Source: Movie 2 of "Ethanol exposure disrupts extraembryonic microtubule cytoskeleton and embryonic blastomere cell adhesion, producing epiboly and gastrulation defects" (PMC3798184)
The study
The authors expose zebrafish embryos to 100 mM ethanol from 2 hours post fertilization (hpf), as a model of fetal alcohol spectrum disorder, and examine epiboly (spreading of cells over the yolk cell) and gastrulation.

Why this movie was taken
To follow radial intercalation, in which cells move between deeper and more external layers. A living TL-strain embryo was injected with FITC-labelled histone-1 (green, nuclei), mounted in agarose and imaged at the most external epiblast layer by confocal microscopy from 4.5 to 5.5 hpf, with several focal planes every 2 min. Grey is DIC. Single panel; the same sequence is played three times: unmarked, then with outlines (solid line, upper-layer cell; dotted line, lower-layer cell), then with added text. The printed clock restarts each time and appears to be h:min:s. No scale bar is given.

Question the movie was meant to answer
How do cells in the outer epiblast region behave, and do they change layer, in an ethanol-treated embryo?

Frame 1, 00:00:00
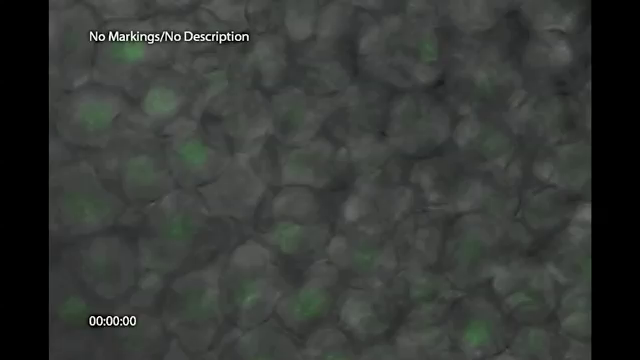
The blastoderm is on the verge of, or just into, epiboly: a cap of loosely packed deep cells that must thin and spread over the yolk cell. In zebrafish generally, a flat epithelial enveloping layer covers these deep cells, while the yolk syncytial layer beneath helps pull the cap vegetally. Deep cells contribute by radial intercalation, squeezing outward between more external neighbours through regulated E-cadherin adhesion, so that a thick tissue becomes a thinner, wider one. Ethanol, if this is the treated embryo, could disturb adhesion, motility or the attachment between layers; the test is whether cells entering the outer epiblast stay there, fail to enter, or drop back.

At this starting point the cells are rounded to polygonal, with crevices between many of them, as expected of motile blastomeres that touch without forming a sealed sheet. Cell outlines overlap, so more than one layer is probably in view. Histone-1 marks compact, roughly round interphase nuclei in some cells, but is faint or absent in others; that may reflect nuclear depth or uneven inheritance of the injected protein, so brightness alone cannot assign a layer. One frame shows arrangement only: no intercalation, and no ethanol effect, can yet be claimed.

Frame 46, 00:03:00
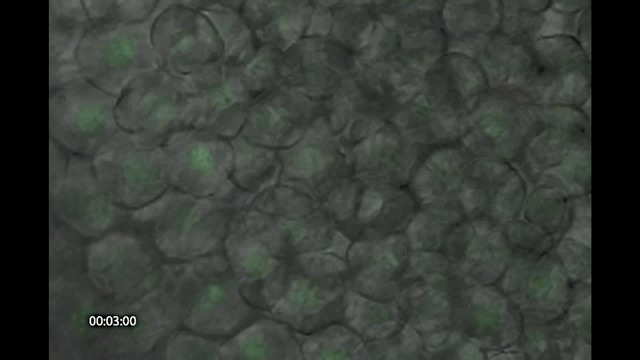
The deep cells are jostling against their neighbours rather than flowing together. Several cells with strongly marked nuclei on the left keep nearly the same places, while contacts and crevices between others are remodelled. That is consistent with E-cadherin contacts that hold yet yield, though adhesion itself is not imaged.

Two places look like possible layer changes. Near the top left, a large round cell becomes distinct by 00:02:00 and remains, while the strong histone-1 signal just below it fades. Near the centre, a wedge-shaped cell profile gives way by 00:03:00 to a rounder outline, and a clear nucleus appears where a smooth, unmarked profile lay. A cell may be squeezing between layers there, and the fading nucleus could be sinking, or entering division.

Cell borders sharpen across the whole field by 00:01:00, so a focal shift explains part of this. Direction of movement, and any ethanol effect, stay open.

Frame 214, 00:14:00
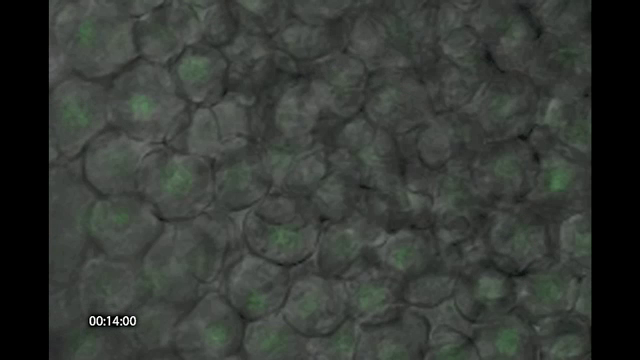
The outer deep cells are exchanging contacts while some of them divide. Left of centre, a cell with a strong histone-1 nucleus persists throughout. Its neighbour toward the centre becomes a large, round cell by 00:10:00, is squeezed into a tall bean shape by 00:12:00, and is smaller and fainter by 00:14:00. Two pale, unmarked profiles now fill the crevice beside them. The likeliest reading is a cell withdrawing from this plane while others move into the gap, but blebs or cells sliding sideways could look similar, and the direction in depth cannot be read here.

Slightly deeper into the field, a small dark profile overlaps another marked cell, clearly from 00:09:00, so layers are still mixing. Near the bottom, two neighbouring cells hold compact, narrow histone-1 bars until about 00:07:00, as expected of metaphase plates. One gives two fainter masses on either side of its plate by 00:08:00; in the other, one mass moves to the cell's edge at 00:09:00. Smaller cells with compact signals stand there at 00:10:00 and rebuild rounder nuclei by about 00:14:00, so both have probably divided, although the sister masses are unequally in focus.

The nucleus I suggested was sinking or dividing near the top left probably did neither, as a strong, rounded signal returns there by 00:05:00.

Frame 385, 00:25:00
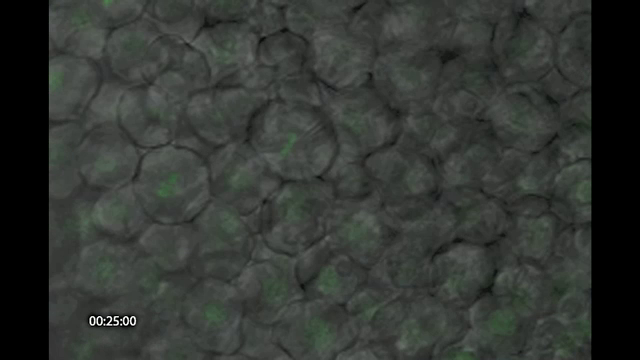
Deep cells are dividing while their neighbours keep changing places. Near the top left, a large cell gathers its histone-1 into a narrow bar from 00:15:00 to 00:17:00, as expected of a metaphase plate seen edge-on. Two separated masses replace it at 00:18:00 and two smaller, overlapping profiles at 00:19:00, so it has probably divided. Near the centre, another bar forms by 00:24:00 where an angular profile held a more diffuse nucleus a minute earlier, and by 00:25:00 a rounded cell surrounds it. The long-tracked cell left of centre is also rounder, and its signal has been compact and irregular since 00:21:00, so it is probably in early mitosis. Neither of these last two has visibly separated its chromosomes.

The pale profiles beside the tracked cell read as one broad cell at 00:17:00, two at 00:19:00, one at 00:20:00, and overlapping contours again by 00:25:00. This alternation suits stacked cells sliding past each other at least as well as a cell entering the gap, so lasting insertion is not shown. Other work in zebrafish finds that mitotic rounding lowers cell-cell adhesion as the early blastoderm becomes more fluid [PMC8055543], so division may contribute to this reshuffling. An ethanol effect cannot be judged.

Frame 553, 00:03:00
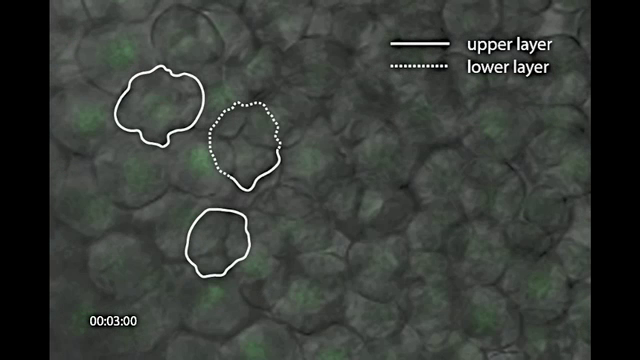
In the last minutes of the first pass, two deep cells most likely divide. The long-tracked cell's compact histone-1 signal at 00:25:00 gives way by 00:26:00 to two condensed masses on either side of its former position, as expected of separating chromosomes. By 00:29:00 only diffuse nuclei remain there, consistent with decondensation. The central cell's metaphase bar is also replaced at 00:26:00 by two fainter signals on either side, with a smaller round profile around one by 00:27:00, so it has probably divided too.

The clock then restarts on the same recording, now with the authors' layer calls. A cell near the top left starts with one edge in the lower layer and is wholly upper by 00:02:00. To its right, a bean-shaped lower-layer cell broadens by 00:03:00 and puts one tip into the upper layer, so outward intercalation has probably begun. A third cell stays upper while its outline flexes, probably through contact remodelling or blebbing.

The first cell's nuclear signal fades while it remains upper, so the fading I noted early on was not evidence of sinking. Whether these entries last remains open.

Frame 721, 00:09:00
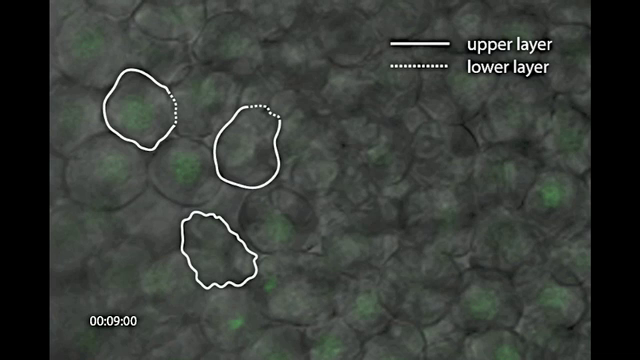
Outward intercalation here proceeds by trial and reversal. By the authors' layer calls, the bean-shaped cell that had one tip in the upper layer is wholly lower again by 00:04:00, so the entry I called under way first failed. It stays lower through 00:06:00, its edge flexing, then gains an upper edge by 00:07:00 and is wholly upper at 00:08:00, with a smaller profile as if squeezing into a tight gap. By 00:09:00 it has widened, but one edge is back in the lower layer.

The top-left cell, upper until 00:08:00, now also has one lower edge, while its histone-1 signal has recovered, again separating brightness from layer. The third cell stays upper despite constant reshaping.

In zebrafish E-cadherin mutants, cells enter the outer layer but fail to stay. Weak anchorage is thus one possible cause here, probably alongside pushing by neighbours, but untreated cells may also waver, so an ethanol effect needs the control.

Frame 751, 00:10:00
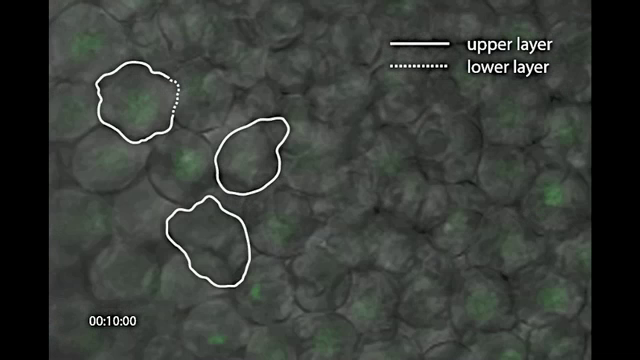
The middle, formerly bean-shaped cell completes its second entry into the outer layer: its last lower-layer edge is now called upper, and that corner has become a blunt projection pushing between neighbours. The projection could be a bleb or an actin-driven protrusion seeking new contacts; neither actin nor E-cadherin is imaged. This is the cell I described in the first pass as large and round at 00:10:00, then squeezed and fading, so its next minutes will test whether it withdraws.

The top-left cell keeps one edge in the lower layer while its free borders flex, so it is neither sinking further nor regaining full insertion. The third cell stays upper, trading its scalloped margin, suggestive of small blebs, for a broader, smoother profile with a tip in the crevice toward the long-tracked cell.

Near the bottom, the two compact histone-1 signals now sit in smaller cells, away from the plates seen at 00:07:00. They are therefore probably sister chromosome sets of two divisions just finishing, with their partners fainter and out of focus.

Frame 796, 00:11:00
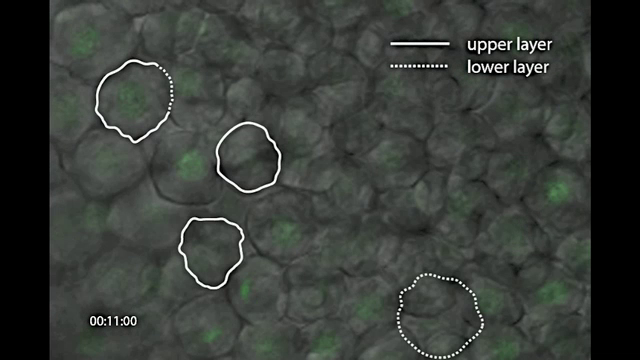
The upper-layer cells pull in their protrusions without dropping out of the layer. The middle cell loses its blunt projection within a minute and becomes nearly round. That short life fits a bleb or a failed exploratory protrusion better than a stable new contact. The cell is still called upper, but its nuclear signal has faded and a dark crease now crosses its profile, perhaps a neighbour overlapping it, so its hold looks unproven.

The third cell shrinks markedly and withdraws its tip from the crevice beside the long-tracked cell, whose lower margin now stands out. It may be narrowing at this level as neighbours press in, though a small focal change could exaggerate this. The top-left cell smooths, and its lower-layer edge lengthens slightly, hinting at slow loss of its position.

The authors now add a fourth cell near the bottom, wholly in the lower layer beneath overlapping contours: a new candidate for outward entry, with none yet seen.

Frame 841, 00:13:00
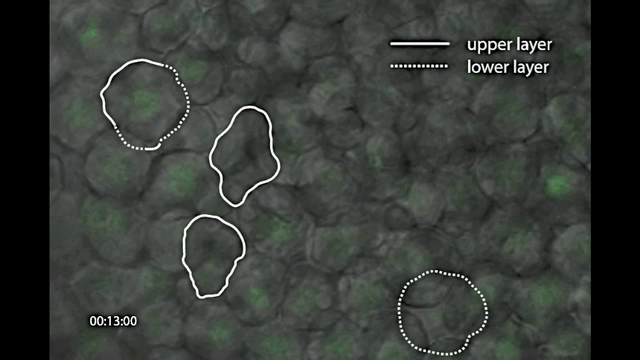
The outer deep cells are holding their layer with unequal success. The top-left cell is losing its place: at 00:12:00 it throws out two blunt lobes on its upper-layer side, but by 00:13:00 these are gone, the cell is round, and lower-layer calls cover its whole inner flank and part of its lower margin. This supports the gradual loss I suspected, perhaps because its protrusions gained no lasting hold or because neighbours are covering it. Its histone-1 is also patchy and strand-like at 00:12:00, so chromosomes may be condensing, and early mitotic rounding could equally explain the lost lobes.

The middle cell stretches into a pear shape and briefly dips one corner into the lower layer beside the long-tracked cell. Within a minute it is wholly upper again, narrowed, with a tip wedged toward the third cell. The squeezing I read as withdrawal in the first pass therefore need not mean leaving the layer. The third cell tapers but stays upper, and the fourth stays lower.

At the far upper left, another histone-1 signal becomes compact, probably chromosomes condensing for mitosis.

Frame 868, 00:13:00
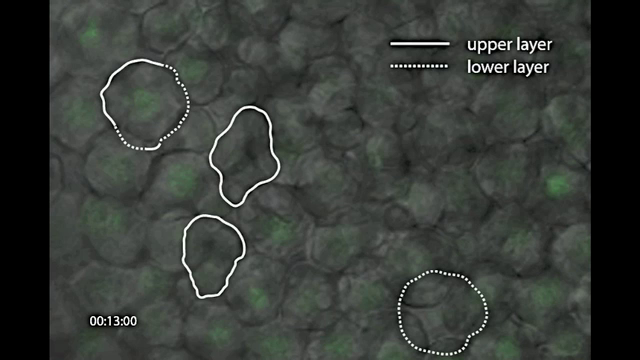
The deep cells show no new behaviour here, because the recording is held at the same 13-minute time point and no developmental time has passed. The unchanged outlines are therefore not evidence that any cell has stabilised. The top-left cell is still caught between layers, the middle and third cells are called wholly upper, and the fourth is wholly lower. Whether the top-left cell finishes sinking, and whether the wedged middle cell keeps its place, must be judged from later time points.

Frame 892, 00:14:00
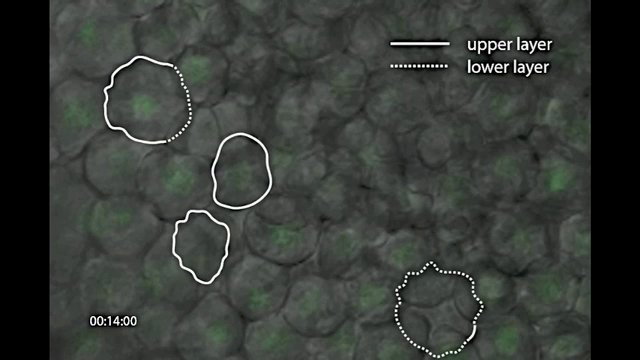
The fourth cell makes its first partial entry into the outer layer. A short stretch of its flank is now called upper, while its once smooth margin turns scalloped with a small pointed tip. It is probably probing between the neighbours whose contours overlap it, using blebs or short protrusions, though one edge is not yet insertion.

The top-left cell recovers upper-layer calls along its lower margin and keeps only its inner flank lower, so my reading of gradual loss was too strong; it is wavering.

The middle cell withdraws its wedged tip and rounds into a compact oval, with a faint histone-1 nucleus visible again. Pale neighbours stand out beside its retreating top, consistent with their moving into the space. It remains wholly upper, so the shrinkage and fading I read here in the first pass as withdrawal from the plane were misleading. The third cell also narrows by about a fifth in area and ruffles without leaving the layer.

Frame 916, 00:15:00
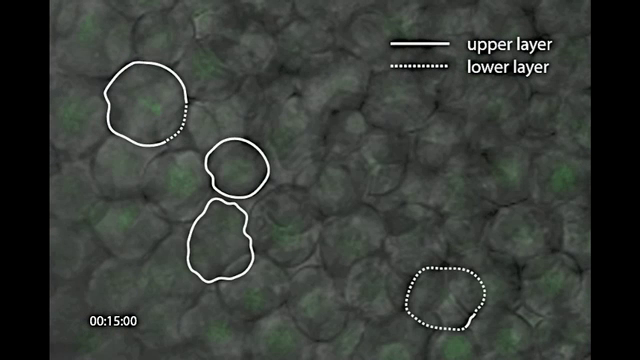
The outer deep cells are redistributing space within the upper layer. The third cell, narrow and ruffled a minute ago, expands and shifts toward the centre, pushing a blunt tip into the crevice between the long-tracked cell and the middle cell. The middle cell shortens and rounds just above that tip, so the two are probably competing for the same gap, though either could have moved first. Both remain wholly upper, which strengthens the view that narrowing at this level can be reversible crowding rather than exit. Some of the third cell's gain may come from a different cross-section being in focus.

The top-left cell regains more of its inner flank, leaving only the lower part in the lower layer. Its histone-1 signal narrows to an oblique streak, the start of the bar I read as a metaphase plate in the first pass, so it is probably entering mitosis while partly inserted.

The fourth cell withdraws its scallops and pointed tip and becomes smaller and smoother. It keeps only a short upper-layer edge, so its probing has not yet won further entry.

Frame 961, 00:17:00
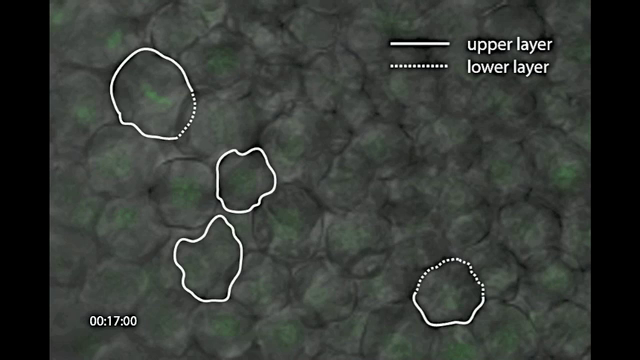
The fourth cell makes its clearest advance into the outer layer. It is still almost wholly lower at 00:16:00, but by 00:17:00 the authors call roughly its lower half upper, and the weak histone-1 signal inside its outline is now centred as a nucleus. One side is probably wedging between more external neighbours while the other stays beneath them, so insertion is partial and could still reverse.

The top-left cell is probably in mitosis, since its histone-1 signal has stayed a narrow oblique bar for three successive minutes, as expected of a metaphase plate. A small lobe at its top comes and goes within that time, and its inner flank remains lower, so it seems to be entering division while straddling the layers.

The third cell withdraws its tip, ruffles its far margin, then sends a new tip into the same crevice. The middle cell did not expand into the vacated space, which weakens my idea of simple competition; both stay upper.

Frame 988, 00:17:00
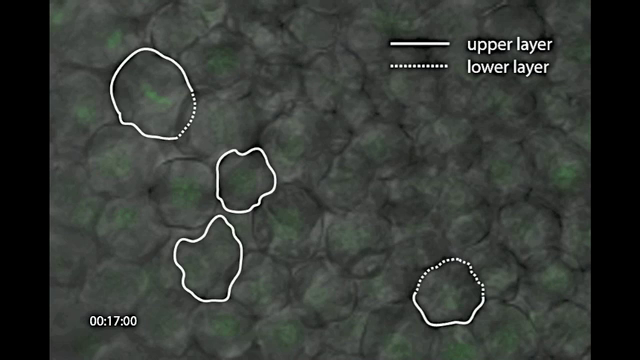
The deep cells show no new behaviour, because the recording is held at the same 17-minute time point and no developmental time passes. The matching outlines, layer calls and histone-1 patterns therefore cannot show that any cell has settled. The top-left cell still holds its bar of histone-1, a probable metaphase plate, with only a short inner flank in the lower layer. The fourth cell is still about half inserted, and the middle and third cells remain wholly upper. The first pass showed the bar separating next, so the open question for the layer calls is where any daughters lie, and whether the fourth cell completes its entry or slips back as the middle cell did on its first attempt.

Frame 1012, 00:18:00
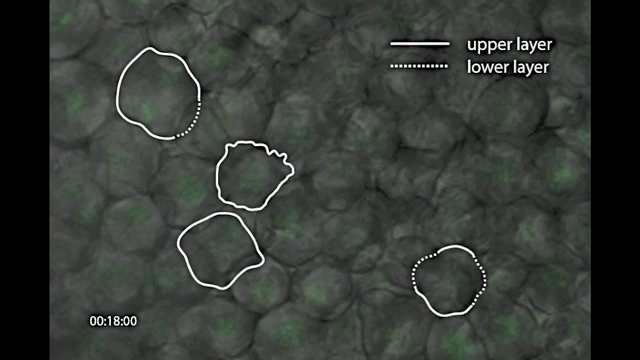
The top-left cell has probably entered anaphase while still straddling the layers. Its bar of histone-1 is replaced within a minute by a compact mass near its outer lower side and a fainter one on the opposite side. They lie across the former plate's long axis, as expected when a spindle pulls sister chromatids apart; the fainter set may sit deeper. No cleavage furrow is visible, and the short inner flank stays lower, so the daughters' layers are undecided.

The fourth cell gains an upper-layer edge on its far side while losing some upper calls on its flanks. The net effect is a small advance, from about half to nearly three fifths of its margin, so it is probably extending into a second gap between overlapping neighbours while still straddling the layers.

The middle cell spreads away from the third cell, with a ruffled margin and a blunt tip, probably blebs or short protrusions. The third cell withdraws its crevice tip, smooths, and forms a new corner toward the centre. Both remain wholly upper.

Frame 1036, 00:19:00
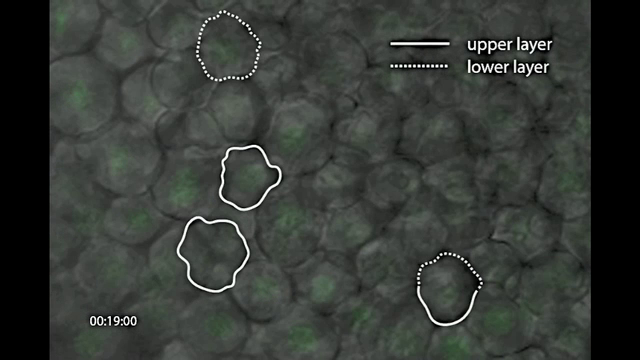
The top-left cell has probably completed its division. Where one large profile stood a minute ago, two smaller ones now overlap, lying along the axis on which its histone-1 masses separated. The outer one keeps a faint nuclear signal, while the inner one is nearly unmarked, perhaps because its chromatin lies out of focus. A neighbour coming into focus could mimic a daughter. The authors stop outlining the cell here, so this division gives no verdict on whether the mother or its daughters kept their layer.

The authors add a fifth cell, beyond the division site and wholly in the lower layer, with a diffuse interphase nucleus: a new candidate for entry.

The fourth cell loses its far upper edge and regains a continuous upper-layer margin on the opposite half, so it is still straddling the layers. The middle cell narrows and trades its ruffles for one blunt bulge, probably a bleb, while the third retracts its corner and becomes gently lobed; both remain wholly upper.

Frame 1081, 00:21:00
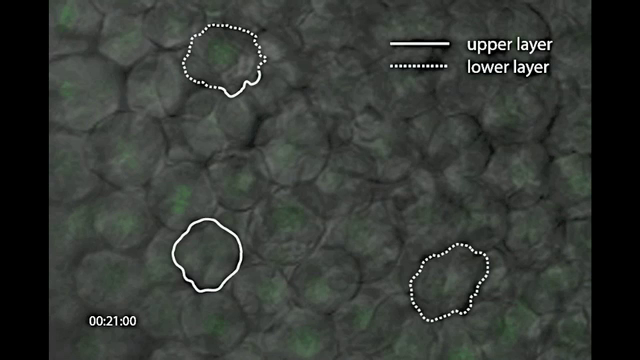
The fourth cell loses its foothold and drops out of the outer layer. It keeps roughly its lower half upper at 00:20:00, though a notch and an internal crease suggest neighbours pressing on it, and by 00:21:00 it is wholly lower and stretched obliquely. This is a second failed entry, after the middle cell's first attempt, and its speed fits contacts too weak to resist crowding, although adhesion is not imaged.

The fifth cell starts its own attempt: wholly lower at 00:20:00, it broadens by 00:21:00 and puts small lobes into the upper layer on the side facing the pale, weakly marked cells, not the probable daughters. Those lobes are probably blebs or short protrusions seeking a gap. Of the daughters, the outer one keeps a small nucleus; a second profile overlaps it again at 00:21:00. Their outer neighbour shows a histone-1 bar at 00:20:00 and signals on either side of it by 00:21:00, so it is probably in anaphase.

The third cell elongates, indents its outer flank, then rounds up, all while upper. The middle cell is no longer outlined, but a round, nucleated cell persists at its site, so its layer is simply uncalled. The long-tracked cell's histone-1 signal is compacting, probably early mitosis.

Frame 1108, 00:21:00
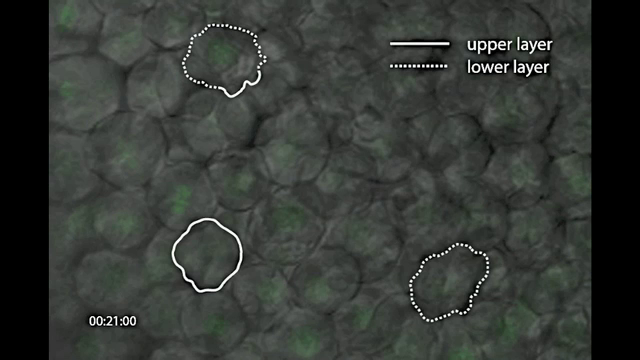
The deep cells show no new behaviour, because the recording is held at the same 21-minute time point and no developmental time passes. The unchanged outlines therefore cannot show that any layer position is stable. The fourth cell is still called wholly lower, the fifth has only its small lobes in the upper layer, and the third remains wholly upper and rounded. The long-tracked cell keeps its compact, irregular histone-1 signal, which still suggests early mitosis.

My description of the fourth cell's exit as a failed entry rests on this single time point, so it should be held more loosely: the middle cell also became wholly lower before entering again. Later time points must show whether the fourth cell retries and whether the fifth cell's lobes lead to insertion or are withdrawn.

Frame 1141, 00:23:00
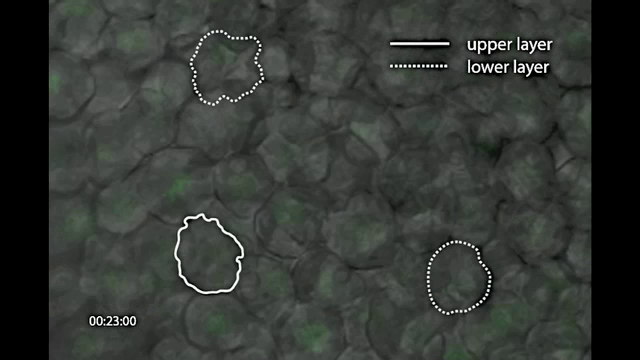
The fifth cell loses its first foothold in the outer layer. Its small lobes are still called upper at 00:22:00, while a pointed corner forms on its lower-layer margin, but by 00:23:00 the lobes are gone and the whole cell is lower. Next to its retreating edge, the pale overlapping profiles read as one broad, smooth cell. They have switched between one and two outlines several times since 00:17:00, so a neighbour spreading into the gap is possible, but stacked cells sliding past each other or a focal change fits as well.

The fourth cell remains wholly lower for a third successive time point, rounding into a smooth oval without visible probing. That makes its exit more convincing, though a retry remains possible. The third cell broadens at 00:22:00, then narrows with small bleb-like bumps and a notch, yet stays upper, so vigorous reshaping need not cost a cell its place.

The long-tracked cell keeps compact, oblique histone-1 without separated masses, supporting mitosis before anaphase. Two lost footholds fit poor anchorage, but an ethanol effect still needs the control.

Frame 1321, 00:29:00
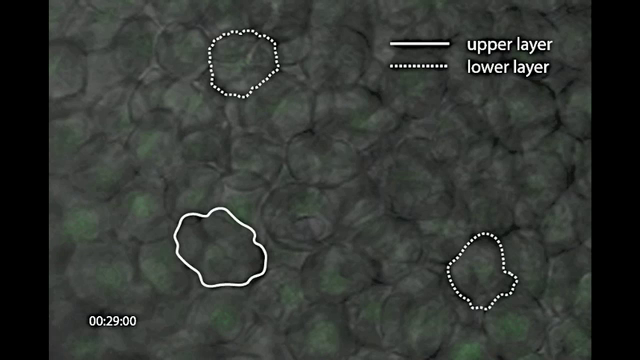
The fifth cell reaches the outer layer but cannot stay there. It becomes wholly upper at 00:24:00, so the lost foothold I described at 00:23:00 was not its last attempt, and it is wholly lower again by 00:25:00. It pushes out a narrow projection at 00:26:00, probably a bleb or exploratory protrusion, then rounds up and remains lower. The fourth cell also stays lower to the end, with only a late side lobe, which confirms its exit for this recording. The third cell keeps its upper position through repeated reshaping, so retention varies between cells. Weak E-cadherin anchorage could explain the brief entry, as could crowding; an ethanol effect still needs the control.

The long-tracked cell separates its histone-1 into two masses by 00:26:00, and distinct cell profiles surround them by 00:27:00, supporting division into two daughters. The central metaphase plate is replaced by two faint signals on either side of it, so that cell probably entered anaphase too.

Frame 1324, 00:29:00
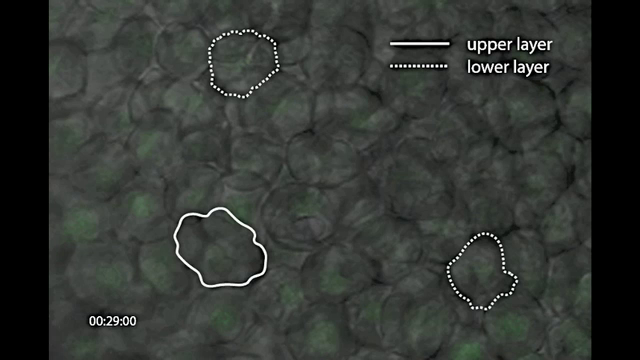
The deep cells show no new behaviour, because the recording is held at the same 29-minute time point and no developmental time passes. The fourth cell's side lobe, still called lower, therefore cannot be read as a lasting protrusion or as a new attempt at entry, and the fifth cell's rounded, wholly lower profile does not show that it has settled.

As the record stands, the third cell has kept its upper place, the fourth and fifth have gained upper-layer footholds and lost them, the middle cell entered on a second attempt before its layer went uncalled, and the top-left cell probably divided while straddling the layers. Entry is thus possible here but often not kept. That would fit weak anchorage to neighbours, though crowding could produce the same reversals, and five selected cells without the control cannot assign the cause to ethanol.

